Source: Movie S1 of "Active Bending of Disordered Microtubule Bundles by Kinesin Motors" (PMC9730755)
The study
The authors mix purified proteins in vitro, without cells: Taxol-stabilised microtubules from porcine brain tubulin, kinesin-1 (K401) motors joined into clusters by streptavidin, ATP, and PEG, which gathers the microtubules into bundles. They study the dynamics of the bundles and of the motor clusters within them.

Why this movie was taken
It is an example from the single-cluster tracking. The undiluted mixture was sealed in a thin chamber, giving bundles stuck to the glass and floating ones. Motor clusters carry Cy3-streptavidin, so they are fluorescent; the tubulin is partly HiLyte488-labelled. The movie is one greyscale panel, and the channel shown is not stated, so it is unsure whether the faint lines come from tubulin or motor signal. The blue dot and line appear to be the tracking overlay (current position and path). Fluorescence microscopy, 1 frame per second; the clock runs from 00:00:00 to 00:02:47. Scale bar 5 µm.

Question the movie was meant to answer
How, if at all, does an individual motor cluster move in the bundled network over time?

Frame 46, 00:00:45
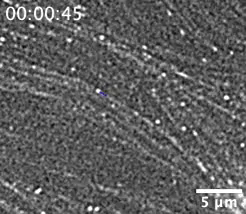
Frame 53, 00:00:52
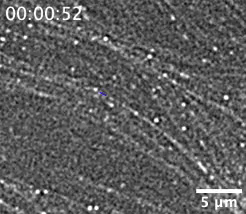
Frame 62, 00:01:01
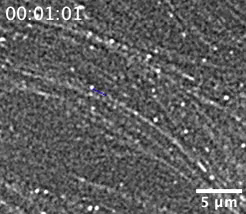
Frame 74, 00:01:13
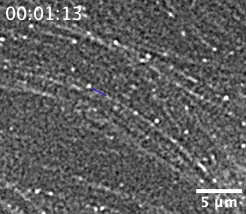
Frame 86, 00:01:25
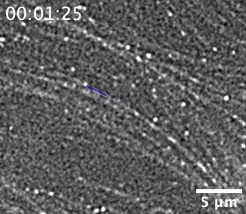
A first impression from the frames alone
One cluster keeps returning to the same home site before it escapes. Followed across all sheets, this cluster overshoots by about 0.35 µm near 38 s and settles at one site from about 42 to 63 s. It leaves by about 1.5 µm toward the scale-bar side by 76 s, and by 85 s it is back within about 0.1 µm of that site. It then launches from there into the long run (86-95 s). Note 11 measured the return against the 73 s position, when the cluster was already about 0.5 µm out, so its argument that the cluster ended behind its start, beyond recoil, is weakened. The return is gradual, at no more than about 0.4 µm/s. Free elastic recoil should be faster than that unless strongly damped, and 1.5 µm is far longer than a kinesin tether. Inference: the home site may be the plus end, or an obstacle, on an oppositely oriented filament to which motors walk the cluster back. A compliant filament tether is the alternative.

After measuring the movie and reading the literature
Motor cluster turns back past its resting place
One fluorescent kinesin cluster rested at a spot for about 22 seconds, ran 1.8 micrometres away, came back at motor-like speed to just past that spot and at once ran off again, which fits ordinary reversals in mixed-direction bundles, although the cause cannot be seen and a weak pull of old resting places is not fully excluded.

In this purified system kinesin-1 clusters sit in microtubule bundles whose filaments point both ways. The first reader saw one bright, untracked cluster return to a "home" site before a long run, and suggested a plus end or an obstacle. What decides this, filament polarity and ends, is invisible here, so the cause stays untested.

The movement is real, in one cluster of one movie. It was followed in 168 of 168 frames, no other spot came close enough to swap identity during the excursion, and static spots drift far less than it moves. It rested 28 s at one place, moved 0.8 µm, overshot and settled, then rested 22 s with 29 nm scatter. After a small trip of 0.28 µm and return, it ran 1.81 µm out, came back, and launched into a run of nearly 4 µm.

The detail changes the meaning. The large return crossed home, turned about 0.15 µm beyond it, and left at once. A docking site should have held it. The three legs have similar speeds, 0.29, 0.36 and 0.41 µm/s, within the paper's ranges. A straight line fits the return better than decay to home, and the best free exponential relaxes 2 µm behind home. Walking back is therefore likelier than recoil, though six points with slightly shrinking steps cannot exclude a tether.

Is home special? Both returns after the home rest ended within 0.16 µm of it. Across three movies, however, large excursions turned within 0.2 µm of the rest in 4 of 29 cases against 3.7 expected, and all excursions in 14 of 48 (p = 0.18). The large-excursion test would find 30% true homing nine times in ten, 20% about two times in three. Against my reading, two of nine windows lean towards homing, 22 of 48 within 0.3 µm (p = 0.02) and 71 of 116 small trips within 0.16 µm (p = 0.03). Neither survives correction, and neighbouring windows show nothing, but a weak bias stays open. This near miss alone has about 8-10% chance, and was picked by eye.

Neighbours seemed to step back together with it, suggesting a shared sliding filament, but 0 of 8 velocity correlations were significant.

The source paper reports reversals in 80 of 1128 clusters, explained by switching to opposite-polarity filaments, and Movie S3 is its example. None of its figures plots return position. This is a clear multi-reversal example of known behaviour, and the home-site idea is not established.

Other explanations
1. Home is a real local feature (plus end of an oppositely oriented filament, junction, obstacle): about 16%. For: a 22 s rest, 2 of 2 later returns within 0.16 µm, and two uncorrected window tests. Against: the large return passed it and stayed one frame; no distinct end or spot is visible there after the cluster leaves; 4 of 29 large excursions against 3.7 expected. Needed test, labelled ends: not possible here.
2. Elastic recoil on a compliant tether: about 7%. For: return steps shrink, and a free exponential has the lowest residual (SSE 0.002). Against: it has tau 7 s and a target of -1.96 µm, about 2 µm behind home, and with its extra parameter it is not preferred (AICc -0.4 against -14.9). Six points make this weak; a tether relaxing to another place is not excluded.
3. The cluster is carried by a sliding filament: about 6%. The kymograph suggested that neighbours stepped back with it near 41 and 80 s, but correlations with 8 neighbours were -0.13 to 0.22, 0 of 8 significant (lowest p = 0.08). An untracked filament is not excluded.
4. Identity swap, drift or spliced frames: about 1%.

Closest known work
Nearest opened: PMC9730755 (source). Same system; reversals, pauses and polarity switching are reported. Left as new: only the position of a return relative to an earlier rest, for one cluster, and a mostly negative count. Its ref 37 (known only through the source text; not found in searches 28, 30, 35): kinesin-1 reversing in PEG-aggregated bundles, 34% of motors. PMC10662051 (opened, passages only): runs, pauses and reversals of vesicles with dynein and kinesin-3; stochastic engagement explains reversals; differs by using motors of opposite direction. PMC11268426 (opened, a check, only the abstract matched): bidirectional sliding of microtubules in kinesin-14 bundles; filaments, not clusters. PMC5746200 (abstract only): mixed-polarity microtubules in dendrites; cells.

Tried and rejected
The first nearest-neighbour tracker lost the cluster at frame 88; a velocity-predicting one kept it. A check gave no output. Co-movement with neighbours looked real in the kymograph but failed the circular-shift test (0 of 8). Homing, all windows. All 48 events: 0.16 µm p = 0.08, 0.2 p = 0.18, 0.3 p = 0.02. The 29 large: p = 0.36, 0.53, 0.07. The 116 small trips: 0.1 µm p = 0.43, 0.16 p = 0.03, 0.2 p = 0.31. Not corrected for nine tests; events from one cluster are not independent. Tracks in other2 and other3 may be broken by the blue overlay, and events were not all checked by eye. A wider count reused one reversal for several rests and was replaced by a check. In a check the cluster's frame 40 trip was counted from its earlier rest.

